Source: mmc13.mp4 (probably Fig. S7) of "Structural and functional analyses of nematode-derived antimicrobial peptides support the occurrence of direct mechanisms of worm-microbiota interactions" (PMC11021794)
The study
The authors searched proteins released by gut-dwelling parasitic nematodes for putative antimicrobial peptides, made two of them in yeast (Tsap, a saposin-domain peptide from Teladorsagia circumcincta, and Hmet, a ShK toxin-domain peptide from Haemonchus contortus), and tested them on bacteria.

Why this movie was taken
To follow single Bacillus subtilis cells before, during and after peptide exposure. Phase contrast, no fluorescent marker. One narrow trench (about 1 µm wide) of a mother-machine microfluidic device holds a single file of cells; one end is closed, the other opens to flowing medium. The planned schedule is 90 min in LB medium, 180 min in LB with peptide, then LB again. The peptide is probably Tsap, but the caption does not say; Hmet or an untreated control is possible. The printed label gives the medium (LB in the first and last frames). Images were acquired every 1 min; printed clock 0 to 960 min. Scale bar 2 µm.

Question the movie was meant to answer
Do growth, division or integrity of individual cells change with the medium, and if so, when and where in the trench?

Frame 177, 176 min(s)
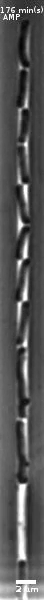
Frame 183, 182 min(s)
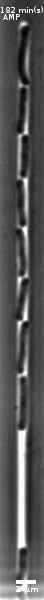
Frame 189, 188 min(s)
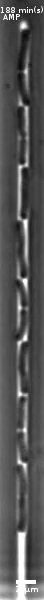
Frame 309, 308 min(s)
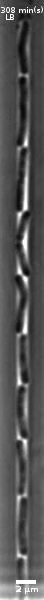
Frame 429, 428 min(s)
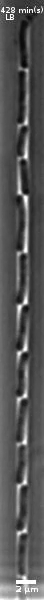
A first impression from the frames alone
Cells are lost as probable sister pairs, within minutes of each other. Seen: two wavy rods vanish between 174 and 176 min, the two knobbed daughters are lost between 178 and 182 min, and two adjacent rods of near-equal length vanish between 694 and 696 min. Inference: lysis timing seems to be set in the mother and inherited, not drawn independently by each cell. A prophage lytic programme induced before division, a shared wall defect or a shared autolysin state could act as this timer. The third pair lysed about seven hours after the peptide, so pair lysis does not need peptide. Spread by contact is an alternative.

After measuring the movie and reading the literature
Bacterial sisters often slow, then burst together
In two single-file Bacillus subtilis movies, five of the eight lysis incidents with a traceable sister destroyed both sisters within about four minutes, four of those five pairs after slowed growth, while three lysed cells left a sister alive, so the fate is shared often but not always and its cause is untested.

First, what could not be tested: no PBS movie, prophage-cured strain, autolysin mutant or reporter exists here, and only two trenches are available. The key comparison, sisters against other neighbours, came out short of significance: 5 of 8 incidents against about 2 of 11 borders, p = 0.074, hand-scored and non-independent.

Bacillus subtilis divides in single file here, so kinship can be read from order and length. The first reader proposed that cells burst as sister pairs because timing is set in the mother.

The pairs are real, 3 of 3 in this movie. At 694-696 min two adjacent rods vanish in mid-trench; removing exactly those two best explains the next frame (cost 4.5 against 21.9 for no loss), and both came from one division at 684-686. The knobbed cells split at 148-150 and were lost one after the other between 178 and 182. The wavy pair was still dividing at 172-174 and gone at 176, so it may have been one unit. Knobbed and wavy mothers are sisters, from a closed-end cell already bent before the peptide label: one abnormal lineage, whose fourth branch did not lyse in view.

Slowing preceded loss in 4 of 5 concordant pairs. The knobbed cells grew at 0.015-0.016 per min beside 0.033-0.035; cell C at 0.0083 beside 0.0348; the reference median is 0.0320. Only in the late pair was slowing seen in the mother before division. The knobbed and P/Q mothers grew normally, and the wavy cell never slowed.

The Hmet movie repeats and breaks the rule. Two sister pairs went together (190-192, 202-204), but T lysed while its sister S, itself slow, survived and repopulated the closed end, and at 608-610 one new sister lived. In the main movie a third survivor was watched for only 4-6 min. S sat between lysed cells, against simple spread; yet two non-sister borders also lysed together, and losses cluster in space. Local damage remains a serious rival.

The late pair shows that current peptide is not needed; the paper's PBS lane also lyses (Fig. 3g). A lasting effect of exposure is not excluded, and the cause of slowing is unknown.

The paper's parts that I read report mean growth and lysis frequency only; mmc11 and some other supplements stayed unopened. The nearest opened work is lineage-shared stress fate in E. coli (PMC3527273). Verdict: pairs confirmed; shared risk plausible; inheritance inferred; a strict timer not supported.

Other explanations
Local or physical cause acting on neighbours, since sisters are always neighbours (about 35%). For: main losses run 164, 176, 178-180, 180-182, each next to the last, near the mouth; mmc12 losses of 190-204 cluster at the closed end, where growth was generally slow (median 0.0192 against 0.0345 earlier); two non-sister borders (W1a-K2, pale-T) also lysed within ~6 min. Against: S spared between lysed cells; both outer neighbours of C/D survived; C/D's mother slowed first.
Incomplete separation, two halves failing as one unit (about 10% overall; about 40% for W, age 0-4 min). Against: K age ~30 min with losses in different frame intervals, C/D ~10 min, P/Q ~34 min.
Prophage induction specifically (about 15%, inside the best explanation): slowing then abrupt loss fits; no reporter or cured strain.
Coincidence of independent lyses (about 5%): lysis is rare over 481 frames with about 12 cells each; no formal rate model was fitted.
Tracking or expulsion artefact: excluded for C/D, not formally excluded for the losses near the mouth. A gap alone is not lysis: the 840-842 gap in mmc12 aligns with no lost cell.

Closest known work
Nearest opened: PMC3527273 (Ni 2012, passages). E. coli under streptomycin; stress response, growth and survival cluster by sub-lineage, are traced to divisions before stress, and persist up to three generations. Same: related cells share growth and fate. Differs: species, drug, agar pad, no pairing of lysis times. Left as new: sisters of B. subtilis lost within ~4 min in 5 of 8 incidents, with slowing beforehand in 4 of 5 pairs.
PMC13729185 (B. subtilis ytr operon; opened, only abstract passages returned): small cells arrest growth, and in mutants lyse. Same: growth arrest before lysis in a subpopulation. Differs: mutants; no sister analysis in the passages returned.
PMC11021794 (source; opened): same data, lysis counted per lineage.
Seen only as search abstracts, not opened: PMC8372035 (beta-lactam lysis of single cells), PMC10516654 (SPbeta repressor), PMC4243946 (B. subtilis lytic-gene deletions), PMC5597794 (fission yeast death). Searches covered titles and abstracts only.

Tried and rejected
Three one-dimensional segmentations failed (walls or cell texture taken for septa) before a midline-band profile worked. The loss detector raised false alarms; 300-302, 356-358, 660-662 and 876-878 were checked by eye and showed no loss. White gaps as a lysis marker were rejected, because cell packs slide (840-842 in mmc12). Formal alignment of the near-mouth losses was uninformative. Automatic tracks of W1a/b (164-172) and of mmc12 T, S, pale2 and 'below2' are unreliable or duplicate another cell; pictures, or direct lengths for S, were used. Left out of the 8 because the sister was not traced: two closed-end losses in mmc12, a pale cell at 314-316 and the founder at 614-616. mmc12 after 210 min was screened by detector and selected strips, so single lyses, which would lower the 5 of 8, may be missed. The Fisher table is hand-scored.

